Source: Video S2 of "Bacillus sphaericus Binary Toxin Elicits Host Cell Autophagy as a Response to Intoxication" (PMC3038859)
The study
Bin, a two-part toxin (BinA and BinB), kills Culex and Anopheles larvae. The authors use MDCK dog kidney epithelial cells engineered to express Cpm1, the mosquito gut receptor for Bin, to study what the toxin does inside cells. Earlier work had shown that Bin forms pores and causes cytoplasmic vacuoles in these cells.

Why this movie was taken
It is a selection from a longer time-lapse (Video S1) used to follow individual cells during intoxication. Subconfluent MDCK-Cpm1 cells are in complete medium at 37°C with equimolar BinA and BinB (50 nM), present throughout. Single panel, greyscale phase contrast, with no fluorescent marker. The selection runs from 15 h to about 19 h after toxin addition. Frames were taken every 15 min (18 frames, about 4 h, which agrees). No clock, labels or scale bar are visible in the first and last frames; the scale is not stated for the movie.

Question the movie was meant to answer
How do the appearance and behaviour of individual cells change over these hours in the continued presence of the toxin?

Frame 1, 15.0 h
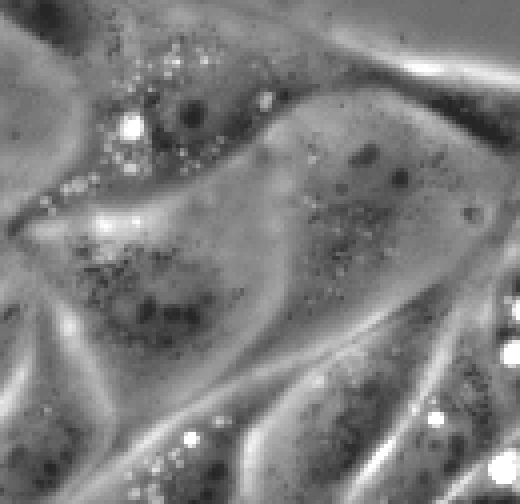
These are MDCK cells, a dog kidney epithelial line that normally spreads into a flat sheet joined by cell-cell junctions while its endosomes and lysosomes continually sort or digest internalised membrane and receptors. These cells also carry Cpm1, the mosquito gut receptor, which gives Bin a docking site that it normally finds on larval midgut cells. BinB is known mainly for receptor binding and BinA for toxicity; earlier work showed that together they form pores and cause vacuoles. The movie asks how individual cells fare as that exposure continues, including whether they die, stay vacuolated or recover.

After 15 h in toxin, the cells are alive-looking and unevenly affected. They remain spread and closely apposed, with a free margin beside open substrate, and the large central cells keep dark nucleoli and granular cytoplasm around the nucleus, without rounding or blebbing. Several neighbours hold clusters of small bright vesicles and a few larger, very bright round bodies, probably swollen, fluid-filled vacuoles, which look bright in phase because they are less refractile than cytoplasm. The central cells have few or none. Differences in receptor level, toxin uptake or stage of response could explain this; without a pre-toxin frame, I cannot tell which vesicles Bin caused.

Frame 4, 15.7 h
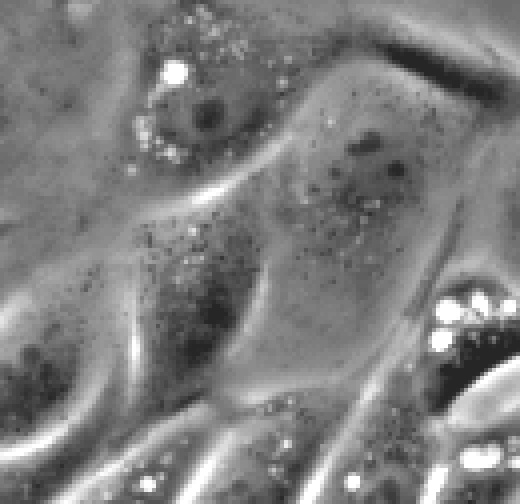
The cells are actively migrating and reshaping despite 15 h in toxin, so the actin and adhesion machinery still works, in vacuolated cells as well as clear ones. The lower cells slide along their neighbours, carrying their bright vacuoles with them. The left central cell stays broad until 15.5 h, then narrows sharply by 15.7 h and its body darkens, as expected if it has become thicker. The right central cell spreads into the space it gives up. Crowding, active contraction, the first stage of mitotic rounding or toxin injury could each explain this, and one narrowing cell cannot tell them apart.

The upper cell keeps its large vacuole, but this moves around the nucleus while smaller vesicles gather along the nuclear edge. That probably reflects cytoskeletal transport plus cell reshaping, with no clear net clearance. A compact, dark cell beside the right central cell holds several large vacuoles. It is moving into view, so the higher count does not show new vacuole formation.

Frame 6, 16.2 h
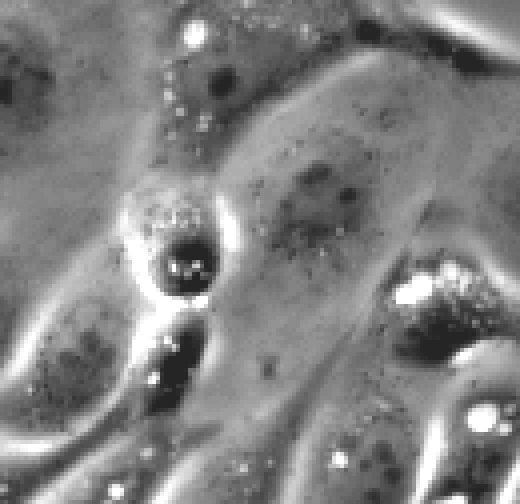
The left central cell has abruptly contracted and lost its spread shape, probably by loosening its adhesions and tightening its cortex. By 15.9 h it is a thick, dark body with strong phase halos. By 16.2 h it is two compact dark bodies joined or touching at a narrow bright waist, each holding small bright vesicles. Cytokinesis would explain the pinching, but the cell looked interphase-like at 15.5 h and no metaphase plate is seen; at one frame every 15 min, the plate could fall between frames. Contraction and fragmentation in a dying cell would also fit. Crowding alone now seems insufficient.

Its right neighbour stays flat with clear nucleoli and moves into the vacated space, so this is one cell's event and not a collapse of the sheet. In the compact vacuolated cell, two separate large vacuoles meet and form one elongated body, and a pair in the cell below looks like a single rounder vacuole. They may be fusing, or only pressing together or overlapping, so a lower count need not mean recovery.

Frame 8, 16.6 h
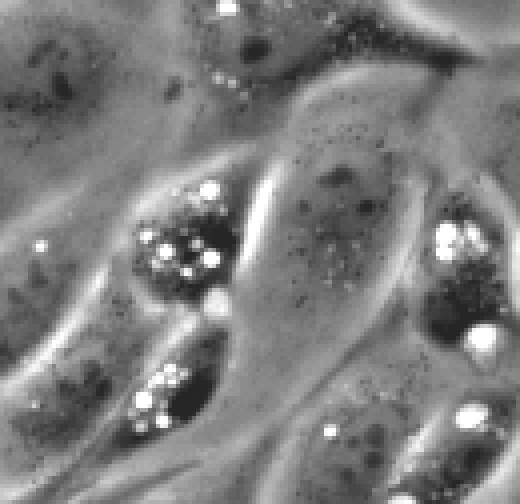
The contracted left cell has most probably divided, and both products are filling with vacuoles within half an hour. At 16.4 h the narrow waist still links or touches two compact bodies. By 16.6 h each has lost its strong halo, broadened or elongated, and begun to re-spread. Dying fragments should shrink or bleb further, so this favours cytokinesis, although chromosomes and reformed nuclei are not resolved. The round bright body at the waist could be a bleb or a vacuole.

The few small vesicles at 16.2 h become about half a dozen larger, rounder ones in each daughter. Flattening may expose hidden vesicles, but their growth suggests fluid-driven swelling, perhaps of endosomes or lysosomes. The flat right neighbour forms no large vacuoles, so susceptibility may rise around division.

In the compact vacuolated cell, the elongated body again shows two lobes, so at least some of its apparent merging was close contact or overlap and not fusion.

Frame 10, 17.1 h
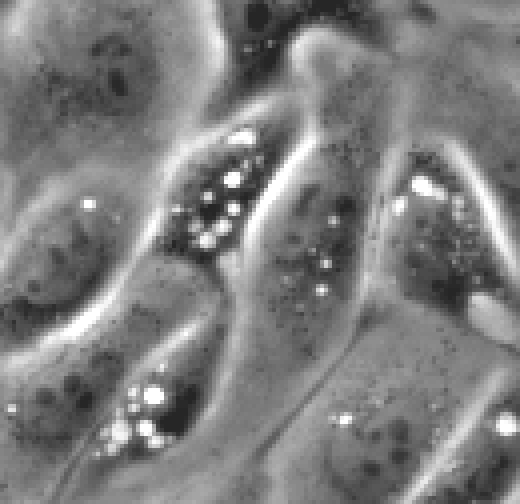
The flat right central cell is narrowing while a few small bright vesicles appear in it, but it is not yet vacuolated like its neighbours. One vesicle lies near its nucleus by 16.9 h and about three by 17.1 h, each only about a quarter or less of the area of the largest vacuole in the presumed daughters. Its front lamella thickens and draws in, and nucleoli are still visible. Small endosomes or lysosomes may be starting to swell, but thickening could also bring existing vesicles into view, and flat neighbours carry single vesicles of similar size. This therefore neither supports nor weakens a link between division and large vacuoles.

The two presumed daughters stay intact and heavily vacuolated. The upper one elongates, and a neighbour's edge pushes between them as the bright body at their waist shrinks and fades, so that body was probably a bleb or residual bridge material, not a vacuole. This supports completed division over death.

The compact vacuolated cell flattens; its large vacuoles become a smaller, elongated group beside many tiny vesicles. Fragmentation, shrinkage or redistribution could explain this, so recovery is possible but unproven.

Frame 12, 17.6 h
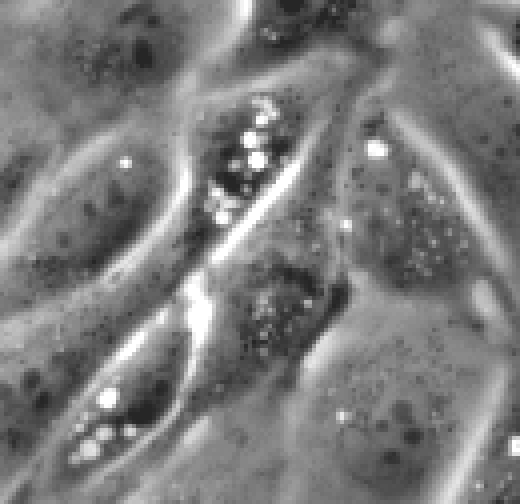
The right central cell is now contracting, much as the left cell did before its presumed division. It narrows by 17.4 h as its nucleoli become hard to make out, and by 17.6 h it is a short, dark, granular body drawn away from its former upper reach. Nucleolar disassembly and mitotic rounding would explain this, but no chromosomes are resolved and toxin-driven contraction remains possible. The bright wedge opening beside the lower daughter probably marks this cell's thickening or retracting edge. Its bright vesicles do not grow: they are smaller at 17.4 h and only small dots remain at 17.6 h, so it enters this contraction without large vacuoles.

The once-compact vacuolated cell keeps spreading and now shows one large vacuole, one small one at its edge and many tiny vesicles. Shrinkage or fission of vacuoles, with toxin still present, makes partial recovery more plausible, although fusion could also lower the count.

Both daughters remain intact. The lower one's smaller vesicles look fewer and some vacuoles paler, while its largest vacuoles persist.

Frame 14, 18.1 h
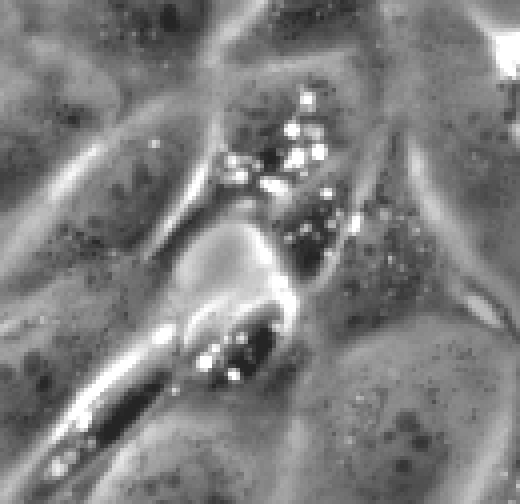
The right central cell has most probably divided, so the contraction at 17.6 h now reads as mitotic rounding more than toxin injury. By 17.8 h it rounds further, with dark material at opposite ends of a paler middle. By 18.1 h two compact dark bodies stand apart, each holding several bright vesicles. Chromosomes are not resolved. The smooth bright area beside them is probably bare substrate exposed as the cells drew in, with halos at their thick edges, although a large bleb is possible.

This is the second presumed division with vesicles in both products, again in a cell that had no large vacuoles beforehand, which strengthens the link between division and vacuolation. Compact shape may also gather vesicles already present.

The earlier daughters differ in shape: the upper one broadens and keeps many large vacuoles, while the lower one narrows into a thick-edged spindle. The once-compact vacuolated cell keeps only one conspicuous vacuole, at its edge, consistent with partial clearance, although movement or fusion of vacuoles remains possible. At the free margin, the very bright edge of another neighbour comes into view. Such a strong halo means a thick or rounded cell, which could be dividing or injured.

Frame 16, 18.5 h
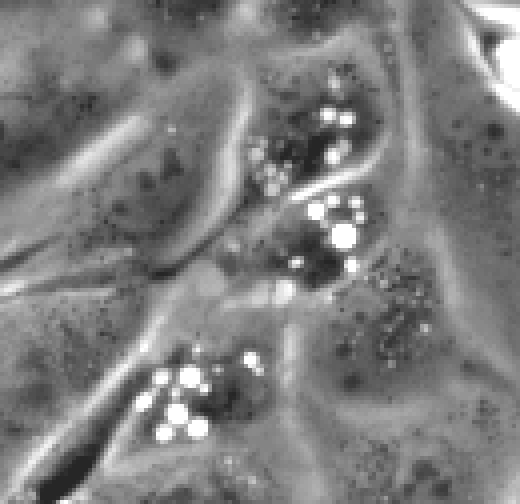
The second pair of daughters is re-spreading while their vacuoles swell, repeating the sequence seen after the first presumed division. At 18.1 h each holds a few small vesicles. By 18.3 h these are larger, and by 18.5 h each cell has about seven or more, including one especially big vacuole in the upper daughter. The vacuoles enlarge as the cells flatten, so compaction of existing vesicles cannot be the whole explanation. Fluid entry or fusion of endosomes or lysosomes is likely, and repetition strengthens the link with division, though two divisions do not prove it.

The smooth bright area between the daughters shrinks and is nearly covered, as expected if they are re-occupying bare substrate, although a retracting bleb would also fit.

In the earlier upper daughter, several vacuoles are now smaller or paler, perhaps the start of resolution. The once-compact vacuolated cell is flat, with clear nucleoli and mostly tiny vesicles. One vacuole near its border could belong to the adjoining daughter. Its recovery looks more plausible despite continued toxin. The neighbour at the free margin remains extremely bright, with little detail visible inside it, so not every cell here looks healthy; only its edge is in view, and death cannot be judged.

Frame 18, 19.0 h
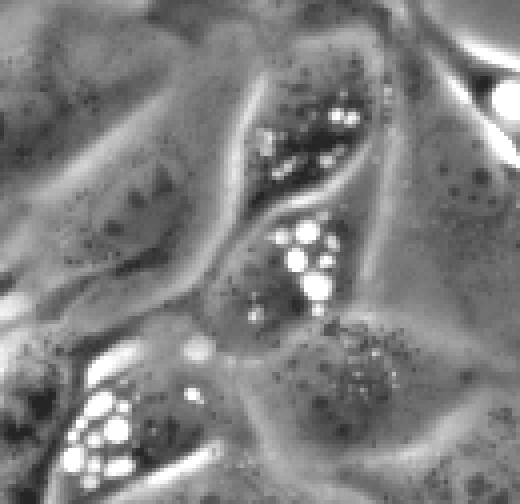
The two recent daughters are still accumulating vacuole volume while behaving like living, post-mitotic cells. In the upper one the biggest vacuole has hardly grown, but two or three neighbours have enlarged as the cell flattens and its nuclear region clears. In the lower one about ten crowd to one side of the nucleus, some deformed against each other; continued fluid entry with some fusion is likely. The daughters have covered most of the smooth gap between them, which favours bare substrate, though a small round bright body at their contact could be a bleb.

The earlier upper daughter goes the other way: its cluster dwindles to a bright pair and a few small, irregular vesicles, with about a quarter of the bright vacuole area it had at 18.1 h, probably through shrinkage, fission or membrane retrieval. The once-compact cell stays flat, with nucleoli and only tiny vesicles.

With toxin still present, vacuolation therefore looks reversible and strongest soon after division. None of the centrally followed cells visibly dies. The partly visible neighbour at the free margin differs: a very large bright vacuole fills much of the thick, dark cell portion in view, with no sign of clearance. Its fate is open, and two divisions with no untreated control cannot establish cause.

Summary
MDCK-Cpm1 cells carry the mosquito receptor that lets Bin bind, and they show an uneven, changing vacuolar response while most remain alive and motile. At 15.0 h the two central cells are flat and nearly clear, while several neighbours hold vacuoles. The left cell contracts from 15.7 h and becomes two bodies by 16.2 h. Both re-spread and fill with larger vacuoles by 16.6 to 17.1 h. The right cell rounds up at 17.6 h, is two bodies by 18.1 h, and its products swell with vacuoles through 19.0 h. Meanwhile a compact vacuolated neighbour loses its large vacuoles between 16.6 and about 18.5 h, and the first upper daughter's bright vacuole area falls to about a quarter between 18.1 and 19.0 h. A neighbour at the free margin does not clear: it appears as a very bright, thick body from 18.1 h and holds a huge vacuole at 19.0 h. The vacuoles are probably late endosomal compartments taking in fluid and fusing, then shrinking as membrane and fluid are retrieved. This movie has no marker, but the study's Rab7 movie shows giant Bin vacuoles rimmed by GFP-Rab7, and its caption says BinB is excluded from them. Toxin is present throughout, so the cells' own state probably governs the cycle.

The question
The movie answers it partly. Individual cells go on migrating, spreading and most probably dividing. Nearly clear cells become heavily vacuolated after division (15.0, 16.2 and 17.1 h for one; 17.1, 18.1 and 19.0 h for the other), whereas vacuolated cells lose large vacuoles without toxin removal (16.2, 17.1, 18.1 and 19.0 h). Vacuolation therefore looks transient and able to arise anew, and none of the central cells visibly dies. The longer Video S1 supports this: the second pair of daughters is nearly clear by about 22 h, and the compact cell itself probably came from the division of an already vacuolated cell at about 13 to 13.5 h. It also shows a limit: the margin neighbour, heavily vacuolated from the start of this selection, rounds up at about 17.75 h and is still a bright, shrunken body at 24 h, so it may have died. The selection has only two presumed divisions, no untreated control, no frames before toxin and no chromosome label, and the first lower daughter is lost at the edge of view. It cannot show whether Bin causes the post-division vacuoles.

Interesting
1. Both products of both divisions vacuolate within about an hour, while flat neighbours stay largely clear. Videos S3 and S4 show the same order in other cells. In mitosis, cells generally go on internalising membrane while recycling falls, so it accumulates in endosomes until recycling restarts as cells divide [PMC2198941]. That might concentrate stored toxin or prime endosomes to swell. I am fairly confident of the sequence, less of the mechanism. Test many divisions with a chromosome label, with and without Bin and in receptor-free cells.

2. Large vacuoles give way to tiny vesicles in continued toxin. This could mean lysosomal or autophagic processing, or loss of surface receptor; Bin is reported to induce autophagy in receptor-bearing MDCK cells [PMC8402332]. I am fairly confident of the clearance, less of the route, and the margin cell suggests it can fail. Follow Rab7, LAMP1 and LC3 reporters through clearance, and inhibit PIKfyve or autophagy.

3. Vacuoles cluster on one side of the nucleus in some daughters (lower daughters at 17.1 and 19.0 h), perhaps gathered near the centrosome by dynein. In Video S4 labelled toxin also gathers in a compact cluster beside the vacuoles. This is tentative, because cell shape could confine them. Label centrosomes and vacuole membranes, then depolymerise microtubules.

